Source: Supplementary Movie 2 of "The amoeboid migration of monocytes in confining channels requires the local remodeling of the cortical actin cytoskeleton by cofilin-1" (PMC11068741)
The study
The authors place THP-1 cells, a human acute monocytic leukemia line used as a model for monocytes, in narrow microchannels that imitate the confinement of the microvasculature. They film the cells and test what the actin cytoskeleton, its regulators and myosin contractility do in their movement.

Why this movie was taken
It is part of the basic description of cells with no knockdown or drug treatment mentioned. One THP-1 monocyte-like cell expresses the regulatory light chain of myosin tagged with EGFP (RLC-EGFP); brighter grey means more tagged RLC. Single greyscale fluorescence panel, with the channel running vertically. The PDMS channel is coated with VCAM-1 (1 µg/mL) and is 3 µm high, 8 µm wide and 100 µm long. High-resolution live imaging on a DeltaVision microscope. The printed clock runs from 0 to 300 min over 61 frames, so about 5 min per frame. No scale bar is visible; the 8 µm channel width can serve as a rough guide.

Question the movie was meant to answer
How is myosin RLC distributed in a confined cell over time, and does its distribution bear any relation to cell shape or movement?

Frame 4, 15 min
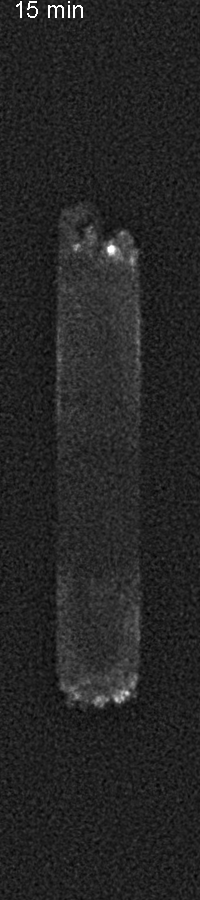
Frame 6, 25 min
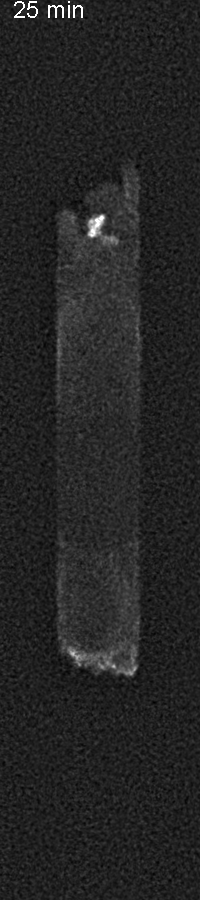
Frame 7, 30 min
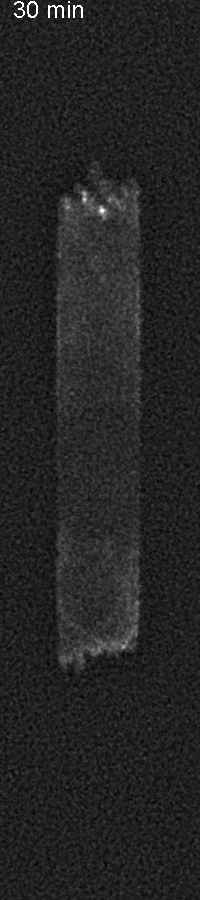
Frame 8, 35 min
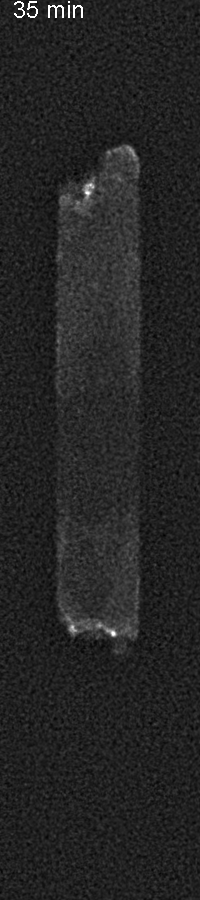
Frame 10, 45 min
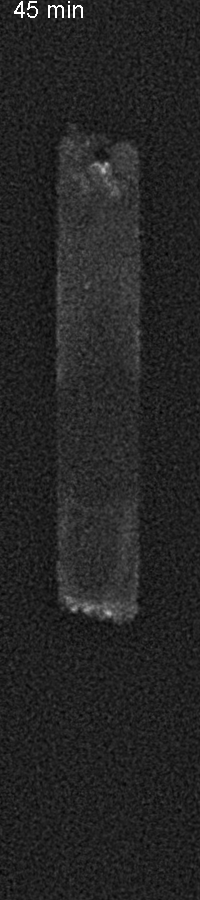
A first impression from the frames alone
Compact light chain foci may mark where the cell will bulge outward next, not where it will retract. Seen in frames: several bright compact foci are followed within about 5 to 10 min by outward movement at or beside the same place. The front spot at 15 min precedes a wall finger on that side by 25 min. The cleft cluster at 25 min precedes filling of the cleft at 30 min. The cleft cluster at 45 min precedes a small bulge between two spots at 50 min and the rimmed dome at 55 min. The lagging-shoulder spot at 110 min precedes a lobe on that side by 115 min. The rear foci at 35 and 270 min precede rear bulges at 40 and 275 min. Established knowledge: local actomyosin over-contraction can rupture cortex or detach membrane and seed a bleb. Inference: the notes found that enrichment does not predict retraction, and the reverse sign may hold for compact foci. The main confound is that foci sit in sites that have just withdrawn, and a recessed site tends to refill anyway.

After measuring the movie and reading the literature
Front myosin spots sit where dents refill
In one squeezed white-blood-cell-line cell, bright myosin spots at the front sit in dents that soon fill out, but similar places in the same frame fill about as often within 5 minutes (spots ahead in 19 pairs, behind in 20), and at the rear the forecast fails.

The first reader proposed that compact bright spots of myosin light chain forecast where a channel-confined THP-1 cell will bulge. I narrow that claim to the front of this one cell, and even there the spots cannot be shown to forecast anything beyond the shape of the edge.

The spots are real, and most of the chosen sequences occur. The lagging shoulder at 110 min advances 39 pixels, about 3.7 um, and the rear dent at 270 min refills. Two first steps go the wrong way. The reader's loose criterion is also easily met: 57 of 64 front foci satisfy it, but so do 80% of random positions in the same frames.

The needed test is whether a spot adds to the dent it sits in, and my tests disagree. Comparing all edge sites, focus sites at the front filled more (0.61 against 0.41), but allowing for concavity, depth, wall distance and recent withdrawal reduced the difference to 0.014, with an interval spanning zero. Pairing each focus with similar sites in the same frame also showed nothing at 5 min (19 above, 20 below), though it leaned positive at 10 and 15 min. Pairing with similar sites in neighbouring frames kept a clear effect, 32 of 47 foci. I give more weight to same-frame pairs, because whole-front advance differs between frames and focus number follows the preceding advance. But those pairs are loosely matched and few, and planted effects show that a weak forecast would be missed. The positive result therefore stays as evidence against my reading.

At the rear the forecast fails: filling exceeded neighbouring-frame controls in 9 of 34 untied pairs. At the front, sites beside spots also withdraw less, as the reader's title suggests (same-frame pairs: less in 28, more in 12). Actin spots in the non-motile cell show the same in nearby-frame matching, so this is not particular to myosin.

What is seen is an association at one end of one cell. What is untested is cause: with 5-min frames a spot cannot be followed into a bleb, no membrane or actin marker was present, and no second myosin movie exists. I inferred, without showing it, that spots are compacted cortex left after withdrawal.

The source paper, all five figures and the supplement viewed, reports rear myosin and front blebs but no such timing. Myosin clusters beside coming blebs and blebbing from concave sites are both known in Dictyostelium. What remains new is a weak, single-cell example in a monocyte line.

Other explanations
1. Front foci independently predict, or seed, bulging: about 20%. For: 32/47 and 35/48 matched foci, 15-min regression, Dictyostelium precedent. Against: same-frame 19/20 at 5 min, regression null at 5 and 10 min, rear failure (9 of 34 untied pairs). Needs a second RLC cell and 1-2 s imaging with membrane and actin; neither exists here. Only 19% of strong front foci have another within 8 px next frame (chance 13%), so a focus cannot be followed into a bleb.
2. Foci mark withdrawal: about 10%, rear only. For: rear 15-min withdrawal +0.154 [0.01, 0.27], 26/37. Against: same-frame pairs show none (15 more, 19 less at 5 min), regression not significant (+0.057 [-0.02, 0.13] at 10 min); at the front, foci withdraw less.
3. Optical or detection artefact: under 5% for the foci themselves. Folded or thick cortex could brighten spots; a few early foci saturate. Less withdrawal beside any bright spot may mean only that dim blebs retract while bright body cortex stays (inference).

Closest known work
PMC9037949 (opened in passages): nearest. Dictyostelium under agarose, 51 blebs in 20 cells; at least one myosin cluster at the front in 78% of blebs, about 72% of those at or next to the bleb; myosin accumulates before initiation. Same: clusters beside coming blebs. Differs: species, cells imaged for about 30 s, timing resolved bleb by bleb.
PMC5532237 (opened in passages): Dictyostelium blebs form preferentially at concave regions and geometry can predict sites in rounded cells. Same as the confound here.
Left as new: only that the front association, not its independence from shape, is also seen in one confined THP-1 cell.
Not opened, listings only: PMC9337749, PMC4632591, PMC8253594.

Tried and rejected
Column-edge permutation test: adjusted front effect at p<0.05 in 1 of 9 settings (z>=8, 10 min, +1.49 px, p=0.043). Contour regression with frame bootstrap; rear 5-min effect clear of zero only for radius 20 px (-0.065 [-0.12, -0.01]). The rear 10-min negative is absent in the late half. Matched pairs from any frame, nearby frames and same frame disagree at the front; nearby-frame matching is positive in both early (13/17) and late (19/30) frames. Placebo shift too small and biased to settle it. Movie 1 failed in a check and used wrong walls in a check, both discarded. Output of a check was cut off before the last Movie 3 results. Many correlated tests, no multiplicity correction.

